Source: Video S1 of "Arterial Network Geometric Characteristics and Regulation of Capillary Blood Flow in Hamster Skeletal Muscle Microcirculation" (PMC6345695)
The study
The authors implant a window chamber in the dorsal skinfold of male Syrian hamsters and, after 48 h recovery, film the small vessels of the thin skin muscle in the awake, restrained animal. They map how the arterioles branch, measure arteriole diameter over time, and relate it to capillary blood flow, at baseline and during vasodilator infusion.

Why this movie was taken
It shows a short terminal arteriolar tree, meaning small arterioles (order 3; capillaries are order 0) that branch directly from a larger connecting "arcading" arteriole. It is cited with the baseline description; the caption states no drug. Single-panel greyscale fluorescence video, real time; the printed clock runs from 01:06:56 to 01:07:54 (read as h:min:s), about 58 s. The paper's tracer is intravenous FITC-dextran (150 kDa), so bright areas should be vessel lumens filled with labelled plasma. No vessels are labelled; objective and scale are not given.

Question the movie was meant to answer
Does the diameter of the arterioles change over time, in which vessels, by how much, and with what timing?

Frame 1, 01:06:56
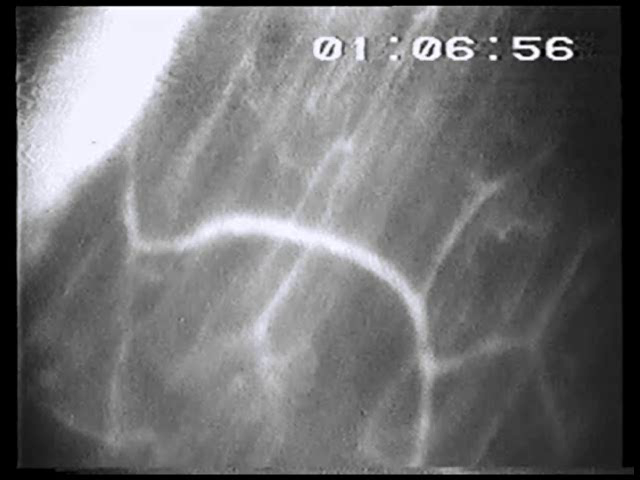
This is the inflow side of a thin skin muscle in an awake hamster. A large vessel, probably the arcading arteriole although nothing is labelled, appears to feed a short terminal tree. The tree's narrow stem bends sharply, continues as a wider curved trunk, and gives off finer branches toward faint parallel streaks, probably capillaries lying along the muscle fibres.

Smooth muscle wrapped around each arteriole sets its lumen by contracting against blood pressure. In arterioles generally, calcium entry and release drive that tone, while endothelial signals, tissue metabolites and sympathetic nerves adjust it. Because resistance rises roughly with the inverse fourth power of radius, slight narrowing of a feeding stem can sharply cut flow to every capillary downstream. The movie asks whether this tone stays steady or cycles, as in vasomotion, with no drug stated.

At this moment the tree is open and filled with FITC-dextran plasma, but its calibre is uneven: the stem and the first segment past the bend are clearly thinner than the mid-trunk, and the stem fades where it meets the large vessel. Since a feeder is usually at least as wide as what it supplies, the inlet is probably partly constricted; fixed anatomy or a stem dipping out of focus could look the same. Only change over time can separate these.

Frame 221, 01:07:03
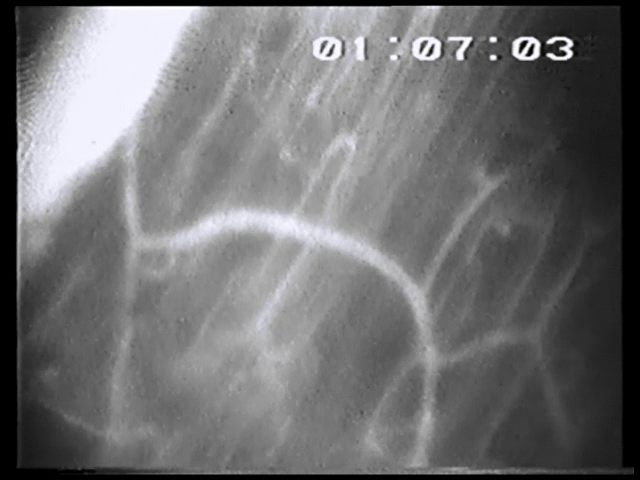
The inlet of the terminal tree relaxes within a few seconds, then begins to tighten again. The stem and first segment past the bend widen by about 06:58–06:59, stay open near 07:01, then narrow slightly, ending still wider than at the start. The branch descending from the bend also fills out, while the mid-trunk changes little in calibre. This supports the earlier reading of a partly constricted inlet and weakens fixed anatomy. Focus shifts during the interval, but would not easily widen the stem while sparing the trunk.

As the inlet opens at 06:57, the trunk's plasma column suddenly dims, starting at the bend and reaching its far end within about 0.2 s. Such a travelling front is carried by flow, so red cells, which exclude FITC-dextran, are probably being let back into a trunk that the narrow inlet had filled mostly with plasma. It also shows that blood runs from the stem outward. The side branches dim with the trunk.

Smooth muscle around the inlet is probably losing and regaining tone as its calcium falls and rises, with gap junctions coordinating neighbouring cells, as in vasomotion elsewhere. One excursion does not establish a rhythm.

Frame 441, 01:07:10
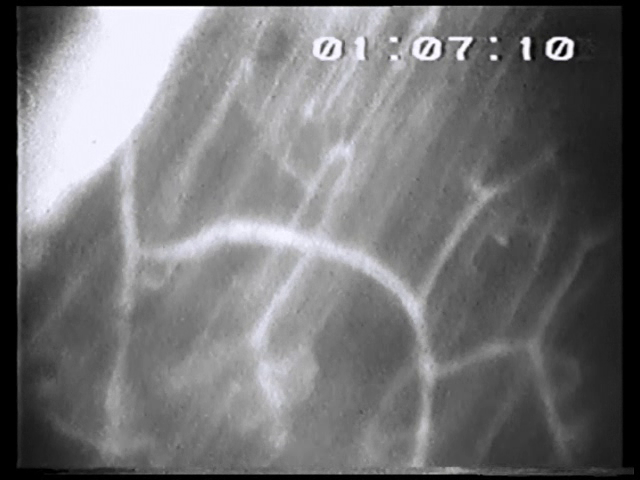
The inlet of the terminal tree goes through a second constriction and starts to reopen, so its smooth muscle looks more like a cycling pacemaker than a one-off relaxation. The stem and first segment past the bend tighten gradually from about 07:06 and are thinnest from 07:09 into 07:10, with the stem fading near the large vessel. The branch descending from the bend dims with them. Late in 07:10 the stem's origin fills again and the descending branch brightens, but the stem has only begun to widen.

As the inlet tightens near 07:09, the trunk and its side branches brighten while the outer trunk slims slightly, although the inlet is still partly open. The background texture hardly changes, so focus alone does not explain this. The narrowed inlet is probably passing plasma but few red cells, which exclude the tracer.

The narrow phases at 06:56 and 07:09 suggest a period near 13 s, in the range of several cycles per minute reported for small skinfold arterioles, but two are too few to prove regularity. Probably calcium release and membrane depolarization recruit the inlet's muscle cells together; when calcium falls, blood pressure helps push the wall back open.

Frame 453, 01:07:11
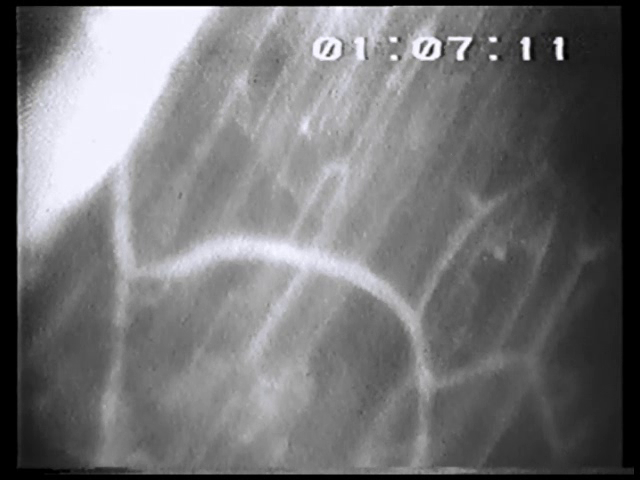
The inlet of the terminal tree completes its reopening within these few tenths of a second, so its smooth muscle is letting go quickly after the 07:09 squeeze. The stem widens by roughly a third and the descending branch refills, while the stem stays continuous with the large vessel.

At the same moment the trunk dims along its length, the inlet end first and the far end about 0.2 s later, and the outer trunk widens a little. A front travelling from the inlet outward fits red cells sweeping back into a trunk that had held mostly plasma, as at 06:57, with pressure returning behind them. The side branches dim too, so their fading is at least partly a change in blood composition rather than closure.

So far, this cycle looks asymmetric, with about three seconds of gradual tightening and a reopening within about a second. Probably the muscle cells' calcium has fallen and blood pressure is pushing the slackened wall open. The tissue starts shifting through focus at the same time, so other changes in fine vessels are not evidence of capillaries closing or being recruited.

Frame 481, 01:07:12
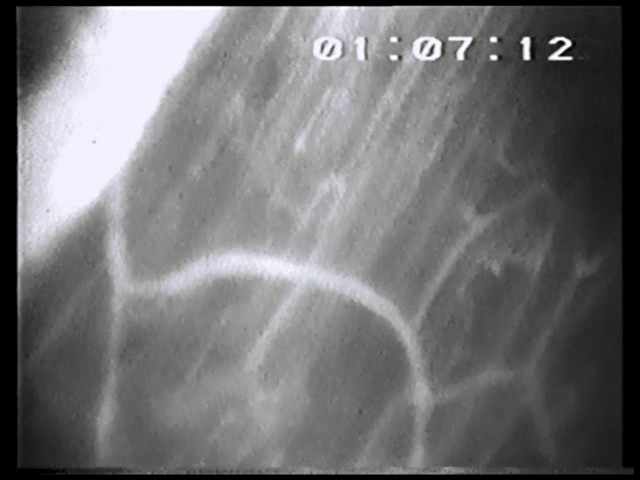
The inlet of the terminal tree stays essentially open, so its smooth muscle is still in the relaxed phase about a second after it reopened from the 07:09 squeeze. The first segment past the bend keeps its reopened calibre and joins the trunk smoothly, and the mid-trunk does not change width. An open phase after a rapid reopening supports the asymmetric cycle. Probably calcium in these muscle cells remains low enough for blood pressure to hold the wall open.

By the end, the stem looks slightly thinner and fainter where it leaves the large vessel, and the branch descending from the bend looks slimmer. This could be tone starting to return, but the whole muscle shifts and refocuses at the same time, so I would not yet call it a constriction. If it is tone, the narrowing should continue over the next few seconds.

The fine vessels beyond the far branches also come and go with focus, so they say nothing firm about capillary flow.

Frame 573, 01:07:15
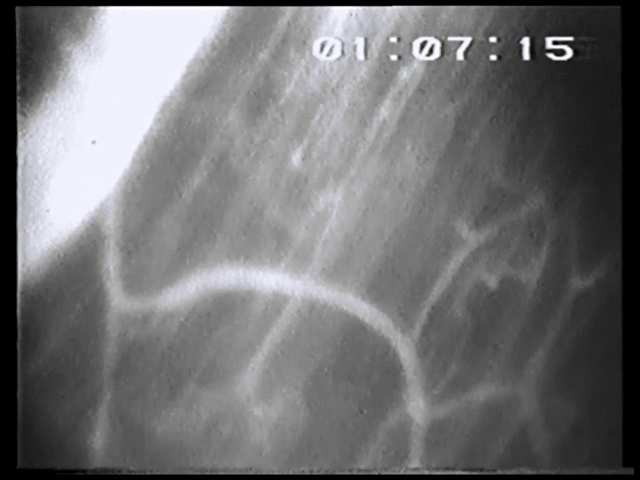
The inlet's smooth muscle stays mostly relaxed to about 07:13, then probably begins to regain tone. The slight thinning suspected at 07:12 did not continue: the stem looked full again around 07:13, so that hint was more likely tissue movement than contraction. From about 07:14 the stem becomes slimmer and fainter near the large vessel, and the branch descending from the bend thins and dims, while the mid-trunk keeps its calibre. The first segment past the bend stays open, so this is weaker than the squeeze at 07:09.

If it is real tone, calcium is probably rising again in the inlet's muscle cells, slowly enough that blood pressure still holds most of the lumen open. A local focus change remains possible, because fine distal vessels become clearer as the stem fades. With the last minimum at 07:09, a roughly 13-second cycle would predict the next near 07:22; a full squeeze well before then would argue against a regular rhythm.

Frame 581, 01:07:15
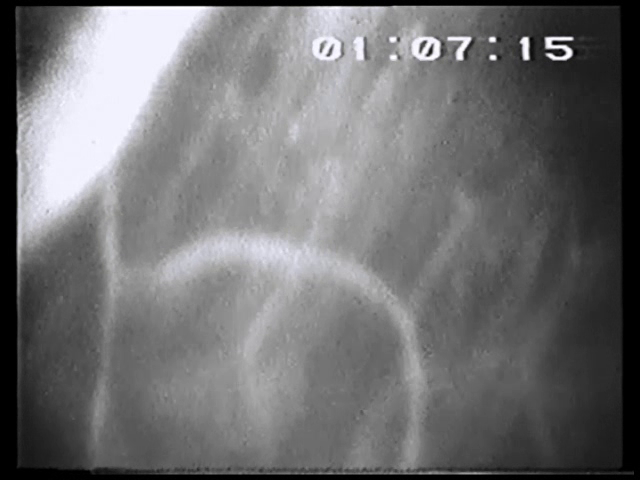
The whole muscle sheet lurches within a fraction of a second and tilts through focus, probably with a breath or a skeletal muscle twitch in the awake animal. The first segment past the bend, which joins the stem to the trunk, briefly fades to a faint bridge, but the trunk also broadens and dims and its side branches almost disappear. The stem and the descending branch, on the other side of the bend, stay filled and fairly sharp.

That division between a blurred trunk side and a clear stem side fits a tilted sheet better than a local closure. It is also too fast for smooth muscle, whose squeeze at 07:09 took seconds to develop. A brief mechanical pinch by the moving fibres cannot be excluded. The dimmer trunk here reports lost focus, not a change in flow.

The stem remains open through the movement, so any tone returning since 07:14 is still slight.

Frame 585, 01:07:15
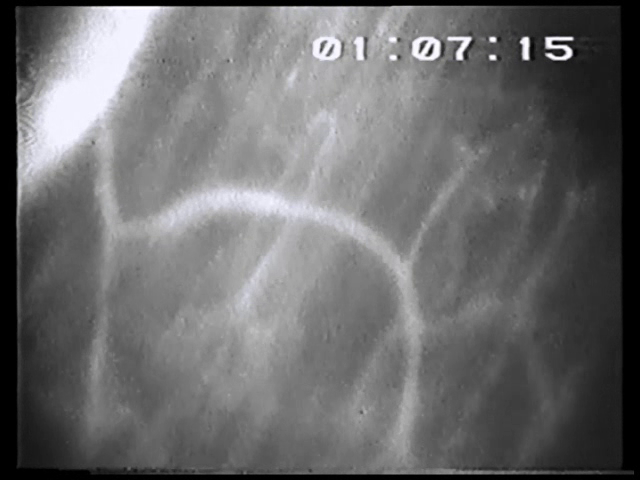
The first segment past the bend carries a clear, continuous plasma column again within a fraction of a second as the whole muscle slides back. The distal branches sharpen while the descending branch and the stem's origin soften. That reciprocal change shows the sheet tilting back through focus, and a recovery this quick is what movement would give, not smooth muscle closing and relaxing. The movement therefore says nothing about the inlet's rhythm.

The segment is still slimmer and dimmer than the mid-trunk, so its smooth muscle may hold some resting tone there, perhaps with tone slowly returning. The trunk shows no clear calibre change. The reappearing fine vessels reflect the same refocusing and are not evidence of capillary recruitment.

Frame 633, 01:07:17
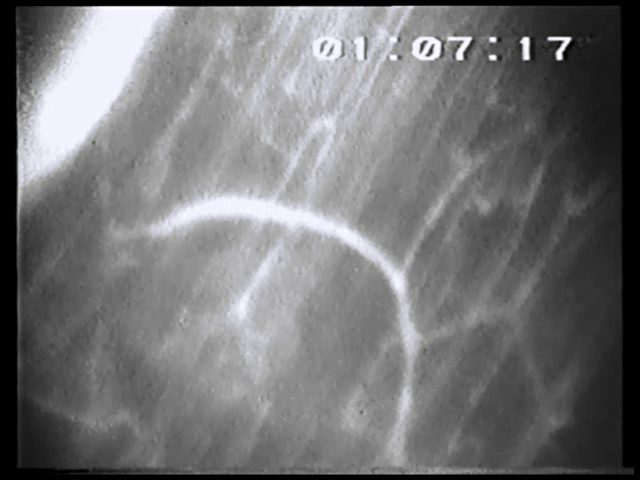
The inlet of the terminal tree constricts until it nearly closes, taking about two seconds. The stem slims through 07:16, fades and is almost lost by 07:17. The first segment past the bend shrinks to a faint thread, and the descending branch empties alongside it. Defocus fits poorly, because fine vessels beside the stem and near the descending branch's lower end sharpen as these lumens vanish. My hint of returning tone at 07:14 now looks right, but this squeeze comes seven to eight seconds after 07:09, which weakens the regular 13-second cycle.

Rising calcium is probably shortening the smooth muscle cells around the stem and bend together, through gap junctions. The descending branch may be contracting too, or narrowing as its pressure falls.

The mid-trunk brightens during the squeeze, probably because the narrowed stem passes plasma while holding back red cells. Bright and dark marks carried along the outer trunk, probably plasma gaps and red cells, become visible and slow down as the inlet shuts. Inflow through this stem is therefore failing, even though the trunk stays filled.

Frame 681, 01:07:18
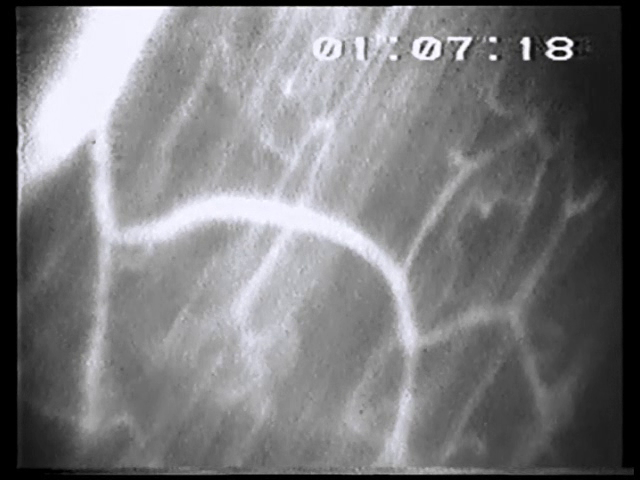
The inlet of the terminal tree reopens in under a second, about half the time it took to close. The stem is barely a thread through most of 07:17, then quickly refills from the large vessel to the bend. The first segment and then the descending branch fill out after it. This stepwise order, with the distal vessels visible throughout, argues against refocusing.

Smooth muscle probably loses enough tone for arterial pressure to push the nearly shut wall apart. Wall tension falls as the lumen narrows, so a small vessel can close, and reopen, abruptly. The descending branch's delay would fit either passive refilling or slower relaxation of its own muscle.

As the stem opens, a dim front runs along the trunk from its inlet end to its far end in about 0.2 s. Returning red cells, which exclude the tracer, are the likely cause, because a focus change would not travel this way. The trunk then brightens and ends wider, fitting restored pressure, though focus may contribute to that brightening.

Fast reopening after slower closure repeats the asymmetry seen at 07:09, although the roughly 13- and 7–8-second intervals between minima suggest an irregular cycle.

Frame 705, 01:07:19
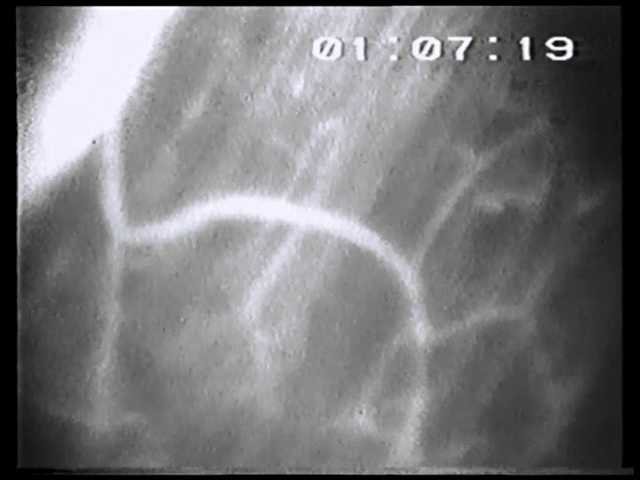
The inlet of the terminal tree stays open for about a second after its abrupt reopening, so its smooth muscle has entered another relaxed phase. The stem keeps its width from the large vessel to the bend, and the first segment remains continuous with the trunk. This supports the asymmetric cycle of slow closure, fast reopening and an open phase.

The stem and descending branch grow gradually dimmer with little loss of width while the distal vessels are still clear. Red cells re-entering with restored inflow would displace labelled plasma and could cause this, though individual cells are not resolved; a slight loss of depth or early tone in the descending branch is also possible. The trunk looks no wider and perhaps slightly slimmer, so the pressure stretch I suggested at 07:18 is not clearly sustained.

At the end the muscle shifts and the distal branches blur together, so their fading is not evidence of closure.

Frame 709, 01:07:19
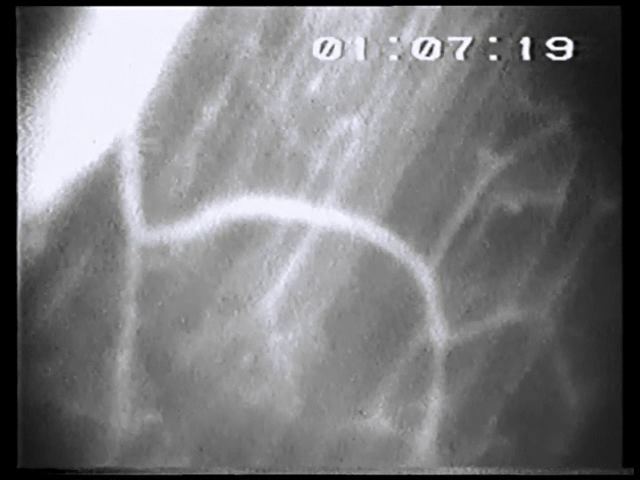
The inlet's smooth muscle stays relaxed within this same second, while the whole muscle sheet slides sideways, carrying the large vessel and the tree along together. The stem and the first segment past the bend keep their calibre and stay continuous from the large vessel to the trunk, so this movement does not pinch them. A breath or a skeletal muscle twitch in the awake animal is the likely cause, because smooth muscle tone would change lumen width rather than displace the entire tissue.

The distal branches, blurred at the end of the last interval, sharpen again, which supports reading their fading as lost focus rather than closure. The descending branch remains dimmer than the stem without clear narrowing, so returning red cells or a slightly different depth still fit better than renewed tone. The trunk's edges are crisper, but its calibre shows no change beyond that blur.

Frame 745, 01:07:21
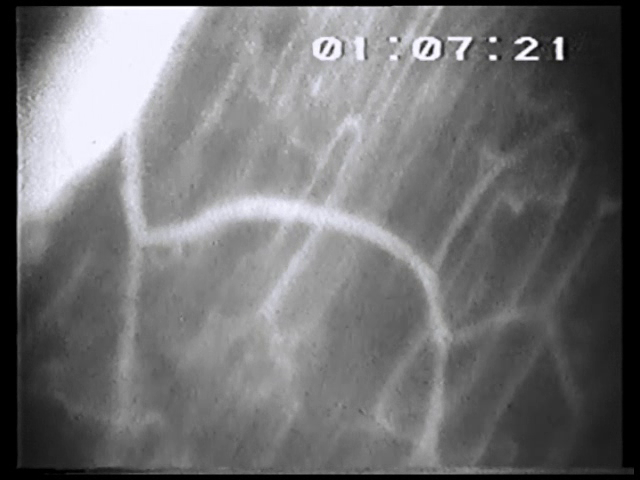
The inlet of the terminal tree stays relaxed about three seconds after its abrupt reopening. The stem and the first segment past the bend keep a continuous, nearly constant lumen, with no sign of the slow tightening that preceded the 07:17 squeeze. Calcium in their smooth muscle is probably still low, much as in the open phase after 07:09.

The mid-trunk's plasma gradually loses brightness along its length, even as the fine distal vessels sharpen, so defocus alone is a poor explanation. Red cells carried in through the open inlet would displace FITC-dextran plasma and dim the column this way, which supports the refilling idea from 07:18. Single cells are not resolved, though, and the surrounding tissue darkens slightly too, so a small change in light or depth may contribute.

The trunk also looks a little slimmer, but lower brightness and crisper edges can narrow its apparent width, so I would not call this constriction. The descending branch remains open, and the clearer capillaries again reflect focus rather than recruitment.

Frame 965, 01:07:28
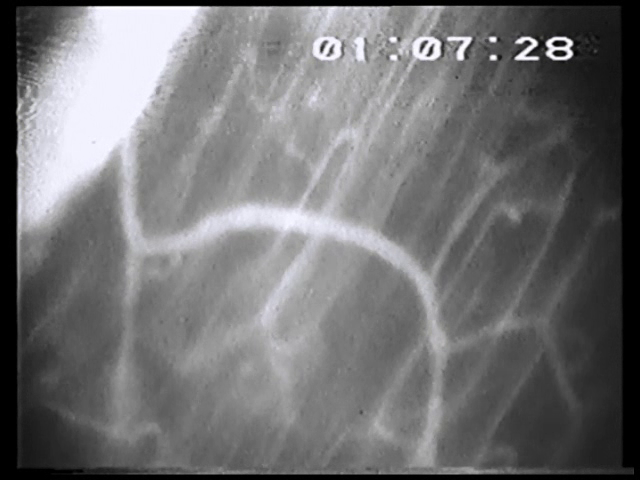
The inlet of the terminal tree goes through another squeeze and release. The stem and first segment past the bend are open at 07:22, narrow by 07:23 and are thinnest near 07:24, when the stem almost disappears beside the large vessel and the descending branch nearly empties. All three have refilled by 07:26. The fine vessel beside the stem stays clear at the minimum, so defocus is a poor explanation.

Minima at about 07:09, 07:17 and 07:24 now suggest a cycle of about 7 seconds, so my 13-second estimate was probably wrong; the slight narrowing at 07:03 may have been a weaker beat. Calcium oscillations coupled through gap junctions probably synchronise the inlet's muscle cells.

Flow in the trunk follows the squeeze. Bright and dark marks in its column, probably plasma gaps and red cells, slow from late 07:23, stop at 07:24 and then drift back toward the inlet by about one trunk width before the stem reopens. Trunk pressure has probably fallen below that of vessels downstream. The trunk slims and then refills, which fits a passive response more than strong contraction of its own. The inlet remains open at 07:28, although the descending branch is slimmer again, perhaps an early return of tone.

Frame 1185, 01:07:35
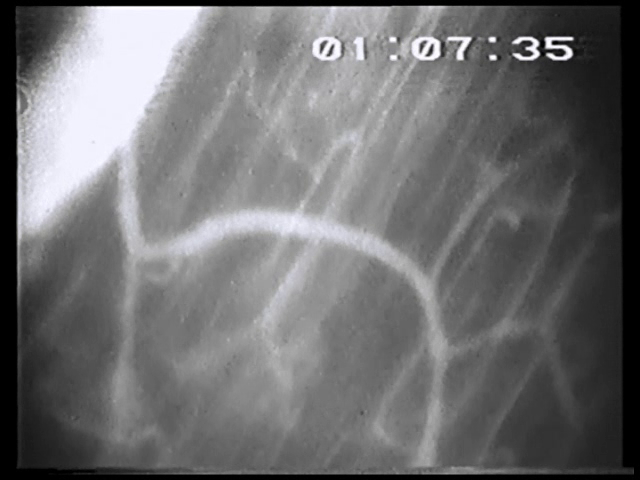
The inlet of the terminal tree closes more completely than in any earlier beat, then reopens. The descending branch leads: already slim at 07:28, it fades below the bend by 07:29 while the stem is still open. By 07:30 the stem and descending branch have no visible lumen and the first segment is a faint thread, and they stay so for over a second, until late 07:31. Fine vessels elsewhere stay sharp, so general defocus does not explain the loss. That lead suggests the branch's own smooth muscle contracts, rather than the branch only emptying as inlet pressure falls.

Minima near 07:09, 07:17, 07:24 and 07:31 support recurrent vasomotion every 6–8 seconds, probably from coupled calcium oscillations in the inlet's muscle.

The trunk keeps a slim, bright plasma column at closure. Marks in its outer part slow, stop near 07:31 and drift back toward the inlet by about two trunk widths, so the closed stem halts and briefly reverses flow. As the stem opens, a dim front sweeps outward and the trunk is wider by 07:32, which fits returning red cells and pressure. The stem is widest near 07:34. By 07:35 the descending branch looks slimmer, possibly the next contraction starting.

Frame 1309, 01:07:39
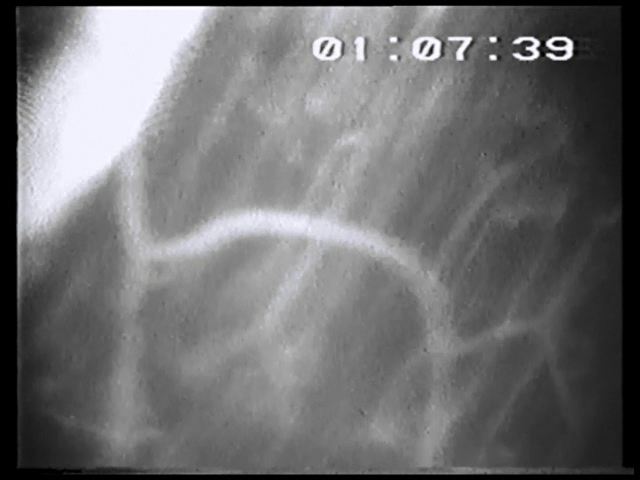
The inlet of the terminal tree shuts again and stays shut for more than a second, its most complete closure so far. The contraction suspected in the descending branch at 07:35 was real: the branch is thin by 07:36, with the stem slimming too. By 07:37 the stem and first segment are only remnants, then no lumen is visible until after 07:38, although nearby capillaries stay sharp. All three are refilled by early 07:39.

This minimum comes about seven seconds after the one near 07:31, supporting recurrent vasomotion. However, most of the closure took under a second, so slow closing with fast reopening is not a fixed rule. Probably a stronger synchronised calcium rise carried the muscle past the point where pressure could hold the lumen open.

The isolated trunk slims by about a quarter to a third into a bright column with a tapered inlet end. Marks in its outer part, probably red cells and plasma gaps, slow, stop near 07:38 and then move back toward the inlet by about one trunk width, as do those in a side branch. The trunk widens again only as the stem reopens, consistent with lost and restored pressure. The broader, softer stem and descending branch at the end reflect defocus, so they do not show further dilation.

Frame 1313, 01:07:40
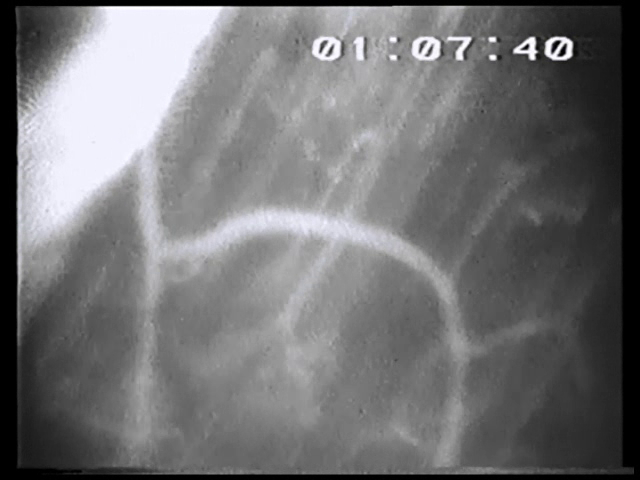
The inlet of the terminal tree stays open a little over a second after its most complete closure, so its smooth muscle is in another relaxed phase. The stem carries a continuous plasma column from the large vessel through the bend into both the trunk and the descending branch.

The stem and descending branch look slimmer than at 07:39, but they are also brighter and crisper, while the far side branches soften and the whole muscle slides sideways. That reciprocal change fits the sheet tilting back through focus, probably with a breath or twitch, and supports reading their earlier breadth as defocus rather than dilation. Renewed tone would be expected to thin and dim them, as in the earlier squeezes.

The mid-trunk shows no clear calibre change and is slightly less bright, perhaps because returning red cells displace labelled plasma, though focus could contribute. If the 6–8-second rhythm holds, the next squeeze should come near 07:44–07:46.

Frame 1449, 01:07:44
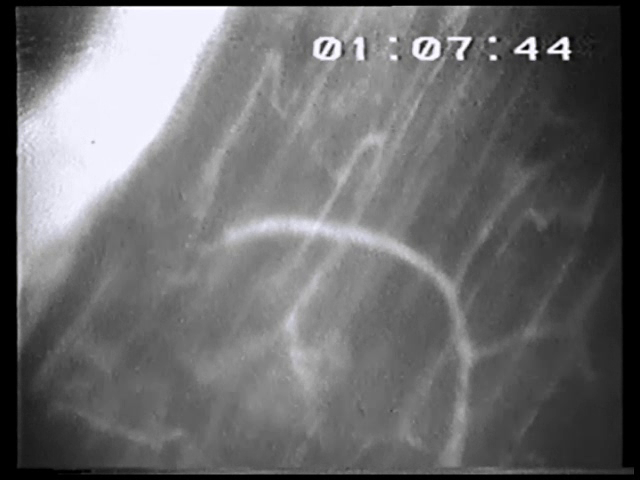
The inlet of the terminal tree closes again, and the descending branch leads as it did before the closure at 07:30. From about 07:41 this branch narrows a short way below the bend, and by early 07:43 that spot is nearly lost while the stem above is still open and plasma remains below. Such focal narrowing fits contraction of the branch's own smooth muscle better than passive emptying.

The stem then collapses to a thread within about a second. By 07:44 it has no visible lumen, and the first segment, still open when the stem was a thread, has closed too. Capillaries nearby stay sharp, so defocus does not explain this. Probably excitation spreads through gap junctions from the branch to the stem and bend, though separate thresholds could give the same order.

Closure falls at the early edge of the predicted window, supporting the 6–8-second rhythm. The small loop beside the bend fades last, as if losing its supply. The isolated trunk slims to a bright, tapered column, and the marks carried in its outer part slow markedly, consistent with lost inflow and pressure.

